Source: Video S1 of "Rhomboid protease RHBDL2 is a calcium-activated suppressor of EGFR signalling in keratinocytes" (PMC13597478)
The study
RHBDL2 is an intramembrane protease at the plasma membrane of epithelial cells. The authors look for its natural substrates in the human keratinocyte line HaCaT and test what its loss does to signalling and cell behaviour.

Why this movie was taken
It belongs to the 2D colony migration assay. Cells were seeded on fibronectin-coated plastic, cultured for at least 40 h to form separate islets, and filmed at 37 °C by phase-contrast microscopy (10× objective); there is no fluorescent marker. Three labelled panels, one colony centred in each: left, WT (parental HaCaT); middle, R2kd (stable shRNA knockdown of RHBDL2); right, Vector (empty-vector control). One image every 10 min; the printed clock, read as h:min:s, runs from 00:00:00 to 21:40:00. Each panel has a scale bar, but its length is not stated.

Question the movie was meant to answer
Do the colonies and the cells in them differ in movement or shape over time between the three cell lines, and if so, how?

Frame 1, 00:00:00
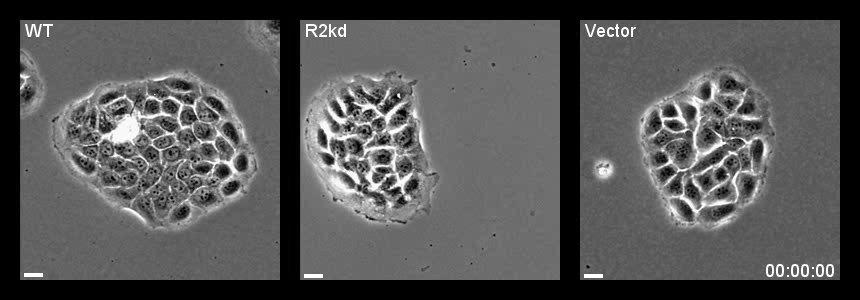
Each islet is a small epithelial sheet of HaCaT keratinocytes. In such sheets, cadherin junctions and desmosomes generally hold neighbours together, integrins grip the fibronectin, and cells at the free edge push out actin-driven lamellipodia. Whether an islet travels or stays put depends on whether those edge forces are coordinated in one direction or cancel around the perimeter. RHBDL2 cleaves membrane proteins within the bilayer, so losing it could alter adhesion or growth-factor signalling at the cell surface; the experiment asks whether this changes colony shape or movement.

At the start, all three islets are cohesive, with polygonal cells packed side by side. The bright borders are partly phase halo around thick cells, so they need not be gaps. WT and Vector cells keep a compact outline with a mostly narrow lamellar rim; a refractile mass on the WT islet is probably rounded or dying cells. The R2kd cells already spread broad, thin lamellae around much of their perimeter, with dark folds at the edge that suggest ruffling. Between protrusions, part of their margin is smooth and bright, perhaps held taut by a contractile actin cable. One frame cannot show whether this reflects knockdown or normal colony variation, nor whether the islet is moving.

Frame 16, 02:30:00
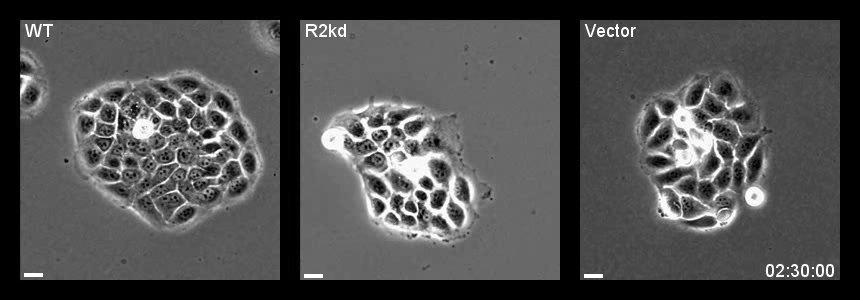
The R2kd islet has switched its direction of protrusion and become motile. The cells on the flank with the broad lamella withdrew it within the first hour, leaving a smooth, bright, probably contractile edge. The islet stretched lengthwise, then cells on the opposite flank, including the formerly smooth margin, spread new ruffling lamellae, so that margin was not a fixed restraint. The whole sheet then shifted toward them by roughly a third of its width while staying cohesive. Asymmetric Rac-driven protrusion with rear actomyosin contraction would explain this, though neither is visible here.

The WT islet drew in one pointed end and rounded up, and Vector held its position, as expected if edge forces largely cancel. Several Vector and R2kd cells rounded up; some became doublets and reflattened within about an hour, indicating mitosis. At least one interior WT cell also rounded and split into two small daughters at about 02:20. Division alone does not explain the travel, since WT and Vector divide without moving. The WT refractile mass persists, favouring dying cells.

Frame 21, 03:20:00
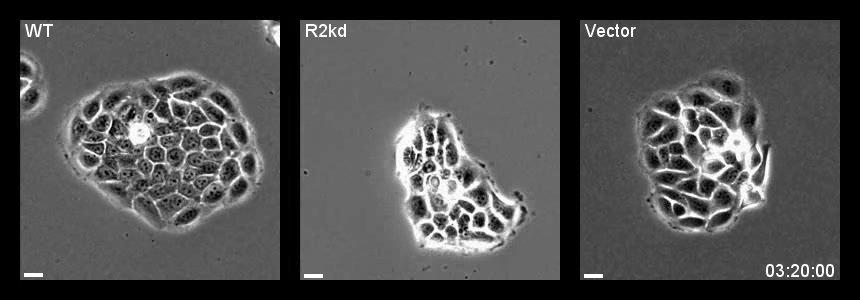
The R2kd islet keeps travelling the same way, but its rear now advances faster than its front, so the sheet narrows and its cells pack closer. The trailing arm swings in behind the body, while the broad lamella on the upper leading flank collapses within about 30 min into a smooth, concave, bright edge. Protrusion persists at the lower front corner, which extends into a ruffling point, and a new lamella appears at the upper end. Leading status therefore passes between groups of edge cells over tens of minutes. Rear contraction and adhesion release, transmitted through intact junctions, probably drive the compaction; the brighter borders fit thicker cells.

The round cell at the R2kd rear becomes lobed, then flattens back into the margin by about 03:10, consistent with division, and is carried along with the sheet.

Vector stays in place while its cells rearrange and round up or flatten; the round cell at its edge respreads. WT only extends one side slightly, so fast, unstable polarity remains specific to this R2kd islet.

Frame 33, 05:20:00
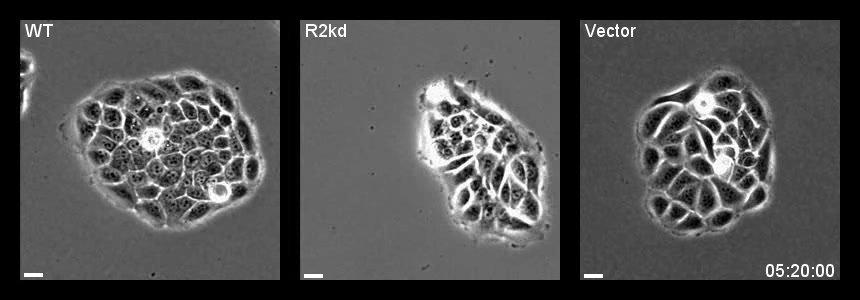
The R2kd islet stops travelling. It advances in the established direction until about 04:20, stretching into a column as its upper end spreads a ruffling lamella; its front then stalls with a smooth, bright, probably contractile edge. By 05:20 cells extend lamellae on several flanks, including the former rear, and the sheet widens again. Protrusion in opposing directions would cancel net traction, so losing a single dominant front could explain the halt. Interior cells become spindle- or lens-shaped and change neighbours while staying cohesive, suggesting tension and remodelling junctions.

A separate rounded cell or doublet with a dark, crescent-like edge approaches the R2kd islet, meets its upper lamella at about 04:40 and stays attached. New adhesion is plausible, but integration is not shown. It arrives after the slowdown begins, so it probably did not trigger it.

WT stays put; one edge cell rounds, becomes a doublet and reflattens, completing another division, and a second rounds. Vector also only rearranges internally.

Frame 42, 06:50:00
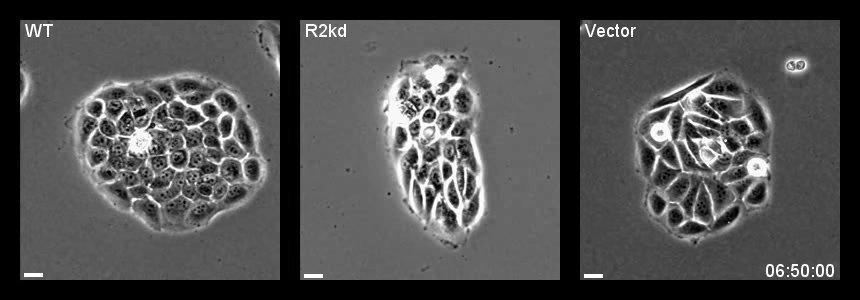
The R2kd islet repolarizes and reverses, so its earlier halt was a pause between two runs rather than the end of migration. Cells on the former rear flank keep a lamella spread while those on the former front lose theirs: one patch there still protrudes at about 06:20, then collapses into a smooth, bright edge by 06:40. Over the 90 min the sheet shifts toward its old rear by about half its present width, without losing cells. A new front pulling while the old one contracts would explain this.

The islet also narrows into a column with ruffling lamellae at both ends, and cells in its lower half become lens-shaped along that axis. This alignment suggests lengthwise tension passed through intact junctions. The attached round cell rides along at the upper end, still not visibly integrated.

WT stays in place, and its rounded edge cell reflattens by 06:00, consistent with division. Vector also holds its position; its upper round cell flattens as two others round up, so rounding and internal remodelling again occur without travel.

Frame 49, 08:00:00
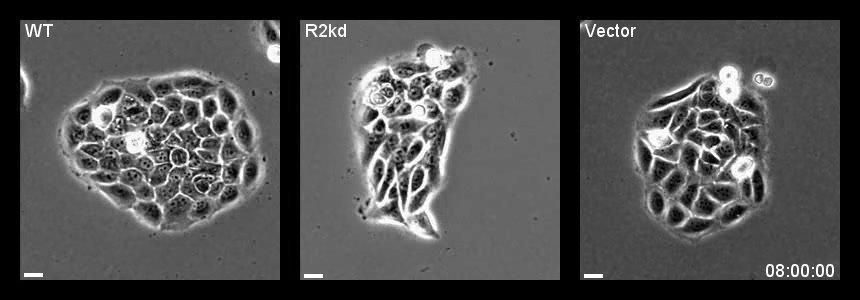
The R2kd islet continues its reversed run, moving toward the flank with the spread lamella by about a quarter of its width and staying cohesive. On the trailing flank a lamella appears mid-edge around 07:20 but collapses within about 20 to 30 min into a smooth, concave, bright edge. A new front that fails this quickly suggests that the established polarity, probably reinforced by rear contractility, now dominates.

The lower end changes most: its single ruffling tip splits into two corners, one still ruffling and the other drawn into a bright, pointed tail. The concave margin between them fits tension between adhesive anchors. Lens-shaped cells remain aligned lengthwise behind it, while upper cells stay polygonal, so strain is probably uneven.

WT broadens on one flank while its opposite edge holds: spreading rather than travel. Vector stays put, although its spindle-shaped interior cells become more polygonal, so such elongation is not unique to knockdown. A Vector edge cell rounds by 07:20 and forms a doublet by 07:50, consistent with mitosis.

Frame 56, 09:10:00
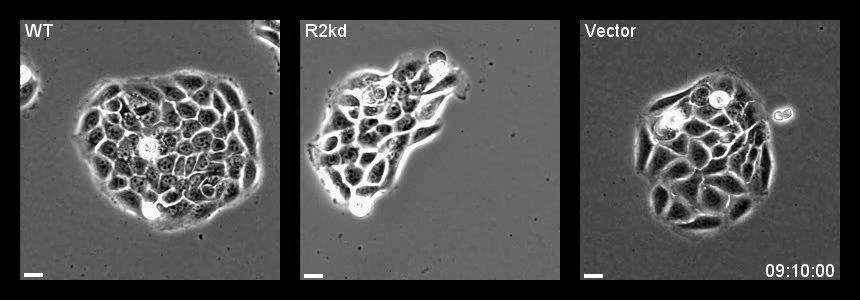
The R2kd islet is now turning rather than simply travelling. Its lower cells keep a lamella toward the established front and swing that way, while the upper end stays nearly in place with its own ruffling corner, so the upright column becomes oblique. Persistent protrusion at separated sites could produce such a pivot, with the upper corner acting as an anchor.

The drawn-out tail cell pivots along the lower margin by 08:10, is pulled up against the body by 08:40, then rounds at the tip by about 09:00. Adhesion release followed by recoil fits, although mitotic entry could explain the final rounding. As this end shortens and broadens, many lens-shaped cells become polygonal, supporting the idea that lengthwise tension had stretched them. Several cells on the trailing flank instead become spindle-shaped beside a concave, bright edge by 09:10, so strain has probably shifted there.

WT retracts its tapered side and rounds up; an interior cell divides and a lower edge cell rounds. Vector stays put while its rounded right-flank cell reflattens.

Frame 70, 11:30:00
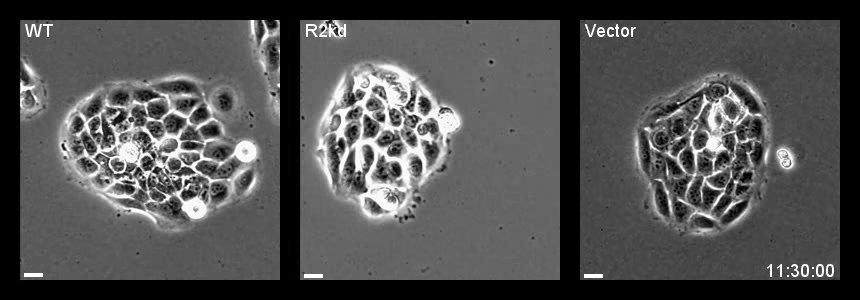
The R2kd islet first folds, then repolarizes again and rounds up. Until about 10:20 its front keeps advancing, partly out of view, while the two ends lag. The trailing edge bends into a deep notch, and cells in the lower arm stretch toward its tip, consistent with tension between two persistent adhesion sites. Cells lining the upper side of the notch then spread a ruffling lamella, clear by 10:40, and the lower tip spreads too. By 11:10 the whole sheet is moving back that way, its former front now smooth and bright, and the notch is largely filled by 11:20. Fresh protrusion at the old rear thus both reshapes and redirects the islet, probably helped by contraction of the old front. By 11:30 many stretched cells are shorter, and the attached round cell remains unintegrated. The rounded former tail cell looks bilobed at about 10:10 and has begun to flatten by 10:30; mitosis is more plausible now, but two daughters are not resolved.

WT broadens on one flank while its opposite margin loosens and one corner cell nearly separates; edge cells round up. Vector's rounded cells largely reflatten while interior cells elongate, and its margin cells slip by only about 10° clockwise around the perimeter, again without travel.

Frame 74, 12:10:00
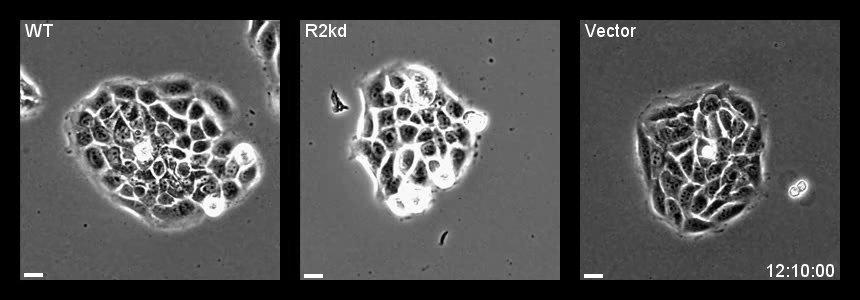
The R2kd islet sustains its new run, so the repolarization that filled the notch has produced travel rather than only rounding. The whole sheet shifts by roughly a quarter of its width toward the flank carrying the attached round cell, which rides along. Cells on the trailing flank lose their thin lamella, leaving bright, concave margins between a few pointed corners by 12:10. This scalloping suggests contractile edges strung between the last adhesions, with rear release keeping pace with the advance. Small interior cells stay polygonal and tightly packed, so junctions probably transmit the movement with little lengthwise stretch.

A lens-shaped cell near the lower end rounds abruptly between 12:00 and 12:10, while its refractile neighbours also thicken. Mitotic entry is possible, but so is local loss of adhesion.

WT stays put: its nearly separated corner cell spreads back against the sheet, so that loosening was reversible, and a rounded edge cell elongates, probably in mitosis. Vector becomes slightly more angular without travelling, while a nearby unattached doublet moves away.

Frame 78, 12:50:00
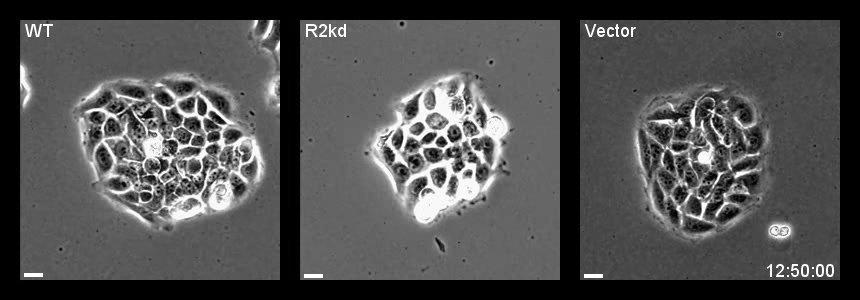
The R2kd islet keeps travelling toward its established front, advancing by about a fifth of its width, and now also turns slightly because its upper cells move farther than its lower ones. At the rear, the upper corner is drawn into a point at 12:20 and pulled in by 12:40, while the edge below it straightens. This fits adhesion release under tension, with unequal release or traction along the sheet probably causing the turn. Neighbours largely stay together, so junctions probably carry the motion. A pale cell beside the upper refractile mass spreads, but the rounded lower cells stay refractile without a clear doublet, leaving mitosis unproven.

WT draws in its previously broad flank, leaving straighter, brighter margins, while the opposite side holds: local retraction rather than travel. Its dividing edge cell flattens by 12:50. Vector remodels its upper cells and regains a rounder outline in place, so edge remodelling alone still does not produce migration.

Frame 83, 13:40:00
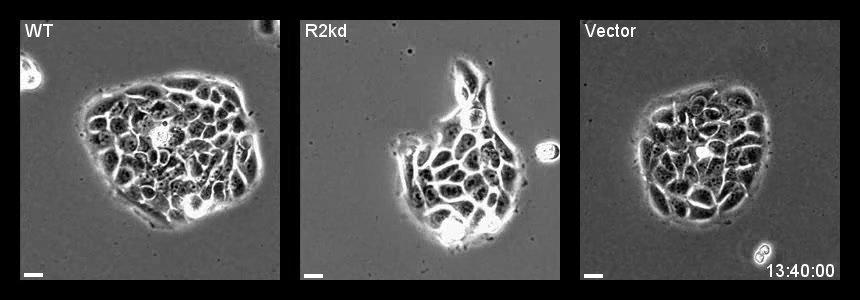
The R2kd islet is being drawn out by opposing movements: its body moves about a fifth of its width forward and also downward, while a few upper cells extend the other way. These cells taper into a narrow neck with concave, bright sides, making the islet flask-shaped by 13:40. A persistently protruding tip cell would explain this, with junctions holding it to the body under tension. On the trailing flank, cells stretch lengthwise and by 13:40 send a ruffling horn upward; a particle clinging to this corner makes its earlier folding look stronger than it is. A lamella also spreads around the lower end. Polarity is again split between several sites.

The attached round cell pulls free by about 13:10, rounds off and moves ahead of the sheet, so its contact was reversible and it never integrated. The lower refractile cells still show no clear division.

WT smooths its outline and one rounded cell reflattens. Vector shortens from below into a rounder sheet, and its margin cells begin to circulate counterclockwise, by about 10°. Neither travels, but Vector's protrusive forces may now be adding up around the perimeter instead of simply cancelling.

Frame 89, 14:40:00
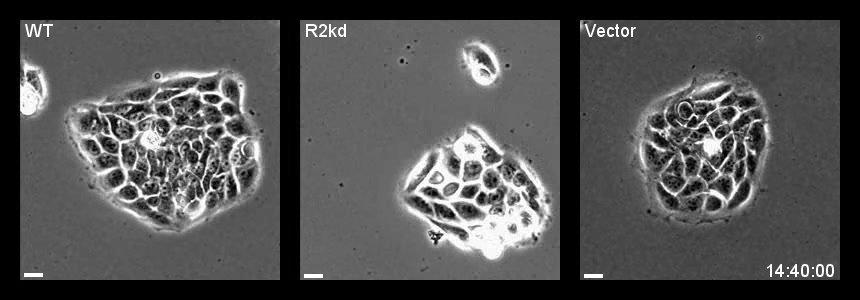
The R2kd islet loses cells for the first time: the pull between its advancing body and the lagging upper tip breaks the connection. The front flank advances by about a quarter of the islet's width and the body sinks away from the tip, while the neck thins from 14:00, narrows to a thread at 14:30 and is gone by 14:40. Two cells are left behind, a flat tip cell and a smaller lens-shaped one that rounds, while the cell stretched into the thread and the neck-base cells draw back into the body, as expected on release of tension. Traction probably exceeded the strength of the last cell–cell contact; one rupture does not show that knockdown weakens junctions generally.

Cells at the lower front corner become thicker and more refractile, probably from crowding or weakened spreading. The trailing horn collapses into a straight edge, where the cells stretch along the margin.

WT extends one upper corner while its rounded lower cell flattens, and its margin cells start to slide slightly counterclockwise. Vector's cells keep circulating in that direction, by a further 10° or so. Their neighbours move together, so this is collective rotation within a fixed outline; both islets remain cohesive and in place.

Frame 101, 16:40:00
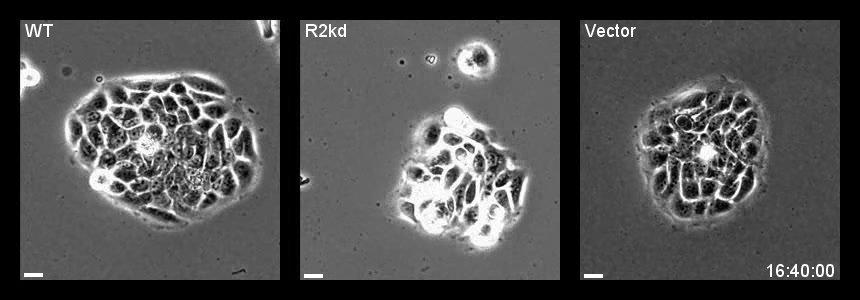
The R2kd islet ends its forward run through a tug-of-war that the old front loses. Cells on the trailing flank re-spread lamellae from about 15:20 and lengthen outward, while the front corner keeps extending past the field edge. By 16:00 the sheet is stretched between them, with a taut, concave upper margin. The front corner then recoils by 16:20, while the former rear holds its ground, so the islet shortens and its upper end rises. Adhesion release at the old front, with contraction transmitted through junctions, would explain this.

The refractile cells now form two bulging clusters along the lower edge, separated by a notch at 16:00. Without clear divisions, crowding or weak spreading remains likelier than mitosis for most. An upper rounded cell resembles a doublet at 16:20, so division is possible there.

The two stranded R2kd cells round and respread nearby without rejoining. WT retracts its extended upper corner as cells along that margin slide counterclockwise, by about 10° on average. Vector's rotation nearly pauses around 15:00 to 16:00, then resumes the same way, adding about 10° in total. Neither travels.

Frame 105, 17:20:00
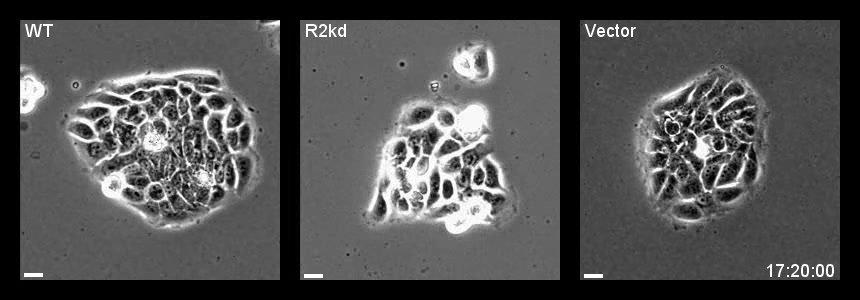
The R2kd islet repolarizes again: having lost its old front, it spreads sideways and shifts by roughly a sixth of its width away from the recoiled corner. Cells on the opposite lower flank lead, drawing their corner into a long point by 17:20, while a lamella fans out at the other lower corner. Protrusion at both ends turns the round sheet into a broad-based trapezoid, with the lower edge taut between, probably under junction-borne tension.

As this flank spreads, its refractile cluster resolves from 17:00 into small, flatter cells, supporting reversible crowding or weak spreading over death. The other cluster stays rounded. The upper rounded cell also remains a single refractile mass, so its earlier doublet appearance is now weaker evidence of division. The stranded R2kd pair, one cell flat and one rounded, is still separate.

WT tapers on one flank while its margin cells slide on counterclockwise by several degrees. Vector lengthens and becomes angular as interior cells turn spindle-shaped; its margin now turns faster, by about 10° in 40 min, without travel. Vigorous cell motion in a stationary islet shows that controls can be motile without being displaced.

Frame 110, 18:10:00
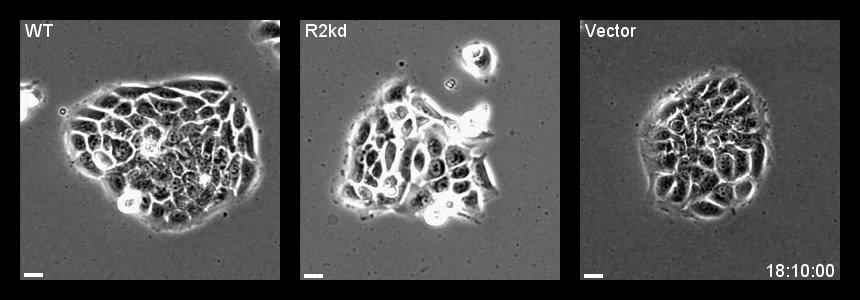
The R2kd islet sustains its new run, but its upper rounded cluster does not keep pace. Cells on the leading flank fan out a ruffling lamella and advance by roughly a fifth of the islet's width, with only a small retreat opposite, so the sheet spreads as it moves. The lower corner cell swings outward as a spindle by 17:50, almost parting from its neighbours, then is gathered back into the margin by 18:00: a reversible leader-like excursion.

The refractile cluster stays nearly put, so a deep notch opens below it from 17:50. By 18:10 its connecting cells are drawn into a thin strand with bright, taut edges. This resembles the neck that broke earlier, with traction again loading a few junctions, though they still hold. On the trailing flank, an edge cell lengthens along a straight, bright margin, probably under contractile tension.

WT sharpens its upper corner, and its margin cells creep on counterclockwise by about 5°. Vector's central refractile mass flattens by 17:50 and the islet rounds up while its margin cells circulate by nearly another 10°. Neither travels.

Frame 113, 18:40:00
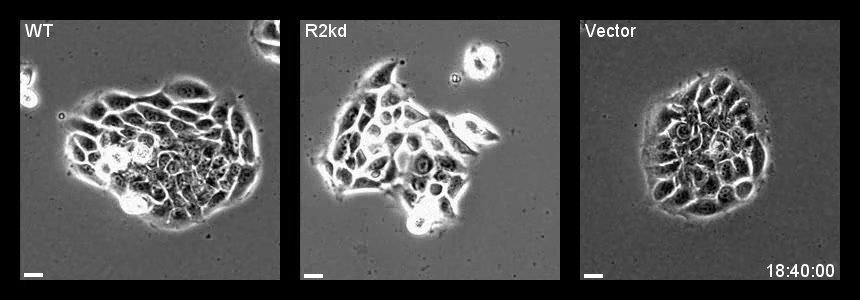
The R2kd islet's endangered neck holds. Instead of being left behind, the upper rounded cluster re-spreads: by 18:30 two elongated cells lie where the thin strand was, with the remaining refractile cell flattening into a lens beside them. This arm swings down toward the body and narrows the notch. Renewed substrate adhesion probably shared the load on those few junctions, so here, unlike at 14:40, cohesion survived the stretch.

The run continues, now with the rear outpacing the front. The lower trailing corner draws in by about a quarter of the islet's width, while the leading flank gains only about a tenth. The area the islet covers does not fall, so this is local rear retraction rather than compaction of the whole sheet. The lower edge loses its thin lamella and becomes a smooth, concave, probably contractile arc between the leading corner and the lower cluster, while a top cell extends a new point.

WT draws in its upper corner as an edge cell bulges outward, and more cells round up; division or death remains unresolved. Vector's rotation slows to a few degrees. Neither travels.

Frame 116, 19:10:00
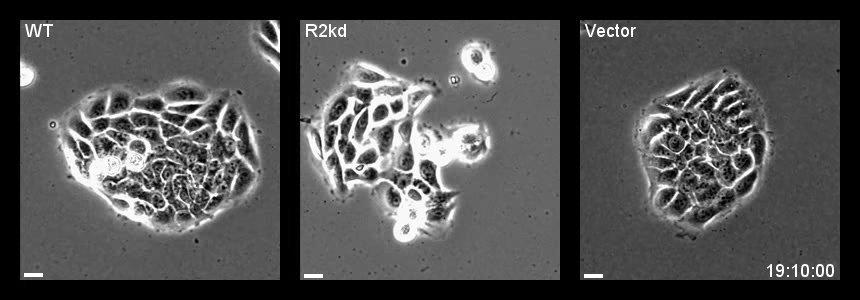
The R2kd islet keeps edging toward its leading flank, by roughly a tenth of its width, but the lagging arm loses its spread shape again. Its elongated cells still bridge to the body at 19:00, with the distal cell flattened and thin-edged; by 19:10 they have shortened into a refractile, rounded chain that stays attached. The arm's re-spreading was therefore transient. Detachment from fibronectin under tension, followed by recoil, would explain such fast rounding, leaving the load on a few junctions.

A notch opens above the arm as the upper edge cells go their own way: the pointed top cell flattens along the margin, and a neighbour rounds at 19:00, then spreads a ruffling corner outward. Cells at the lower trailing corner also extend spikes, so protrusion is again divided among several sites.

WT's rounded lower edge cell flattens by 19:00, arguing against death there, and its counterclockwise slide is almost over after about 30° on average since 13:00. Vector's upper cells become spindle-shaped and slanted as its margin turns a further 6° or so. Neither islet travels.

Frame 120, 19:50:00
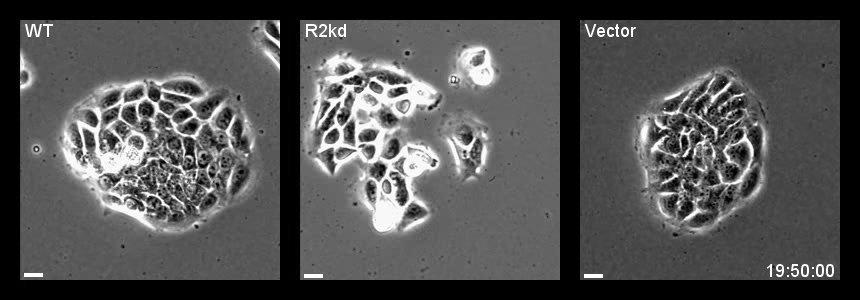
The R2kd islet loses cells a second time: the arm that survived its earlier stretch now breaks at its junctions. By 19:20 only a thin thread joins the outermost cells to the sheet; by 19:30 it is gone, and the rest of the chain has recoiled into a refractile clump on the body's edge. The stranded part, about three cells, flattens into a spread island by 19:40 to 19:50, so it is viable and grips fibronectin well. That renewed grip probably helped load the last contact. Cohesion at 18:40 was thus only a delay, although two breaks in one islet cannot separate weak junctions from high traction.

The run stalls, with little net gain on the leading flank. The lower ruffling corner collapses into a straight edge, then a corner cell spreads again. An upper edge cell rounds by 19:40 and pushes out a blunt process, while a notch deepens between the upper and lower lobes, leaving a narrower bridge.

WT flank cells become less spindle-shaped, and the slide along its upper margin reverses to clockwise. Vector lengthens slightly and keeps rotating counterclockwise, by about 7°. Both stay intact and in place.

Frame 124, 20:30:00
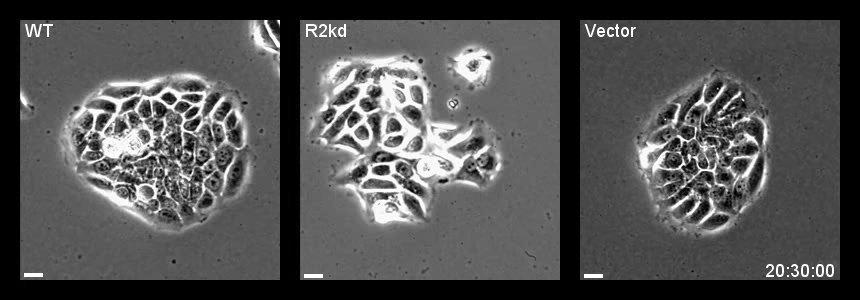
The R2kd islet recovers its stranded island, so the second break was reversible. The island hardly moves; cells from the body close the gap. A cell beside the refractile clump spreads a lamella by 20:00 and reaches the island by about 20:10. The rounded upper edge cell probably folds in along the margin, slips down it, then stretches toward the island at 20:20 and lies flattened between island and body by 20:30. Protrusion followed by new cadherin contacts would explain this and argues against a complete loss of adhesive ability, although the strength of the new bridge is untested.

The lobes also come together: the notch facing the island fills with packed polygonal cells, and the lower cells broaden into a fan as their refractile cluster partly flattens, again fitting reversible rounding. Protrusion on several flanks leaves little net travel. The older stranded pair respreads but stays separate.

WT and Vector each show one edge or near-edge cell rounding up. Vector's margin turns about 10° more, and WT's upper cells continue their clockwise return, so cells stream along both perimeters while the islets remain cohesive and in place.

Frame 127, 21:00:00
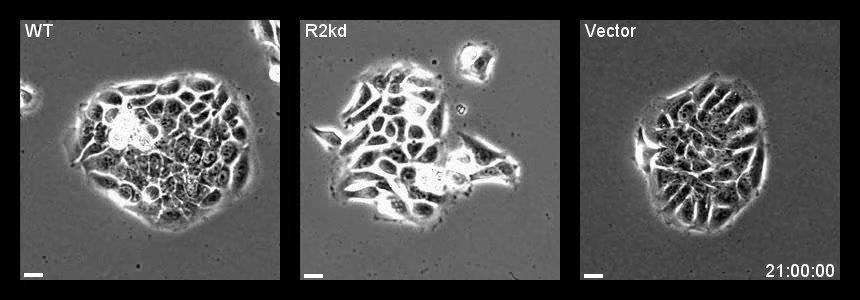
The R2kd islet reverses again, toward the island it has just recovered, and begins to shed a cell at its new rear. The upper body shifts that way by roughly an eighth of its width, while the lower lobe mainly broadens and the cleft between the lobes closes. On the trailing flank, cells stretch into parallel spindles, and one corner cell is drawn out by 20:50. By 21:00 it is a tapered cell touching the sheet at most by its tip, consistent with strong substrate grip outlasting weakening cell contact, though complete separation is not clear.

The bridge to the island holds so far. The island cells move outward and elongate between concave, bright margins, suggesting tension, while the refractile clump at the bridge enlarges by 20:50, probably as neighbouring cells round or crowd there.

WT draws one edge cell into a spindle beside a small cleft, and its refractile mass thickens. Vector's rounded edge cell stretches along the margin without a visible doublet, weakening mitosis as an explanation; the rest of its margin keeps circulating counterclockwise, by about 7°. Neither islet travels.

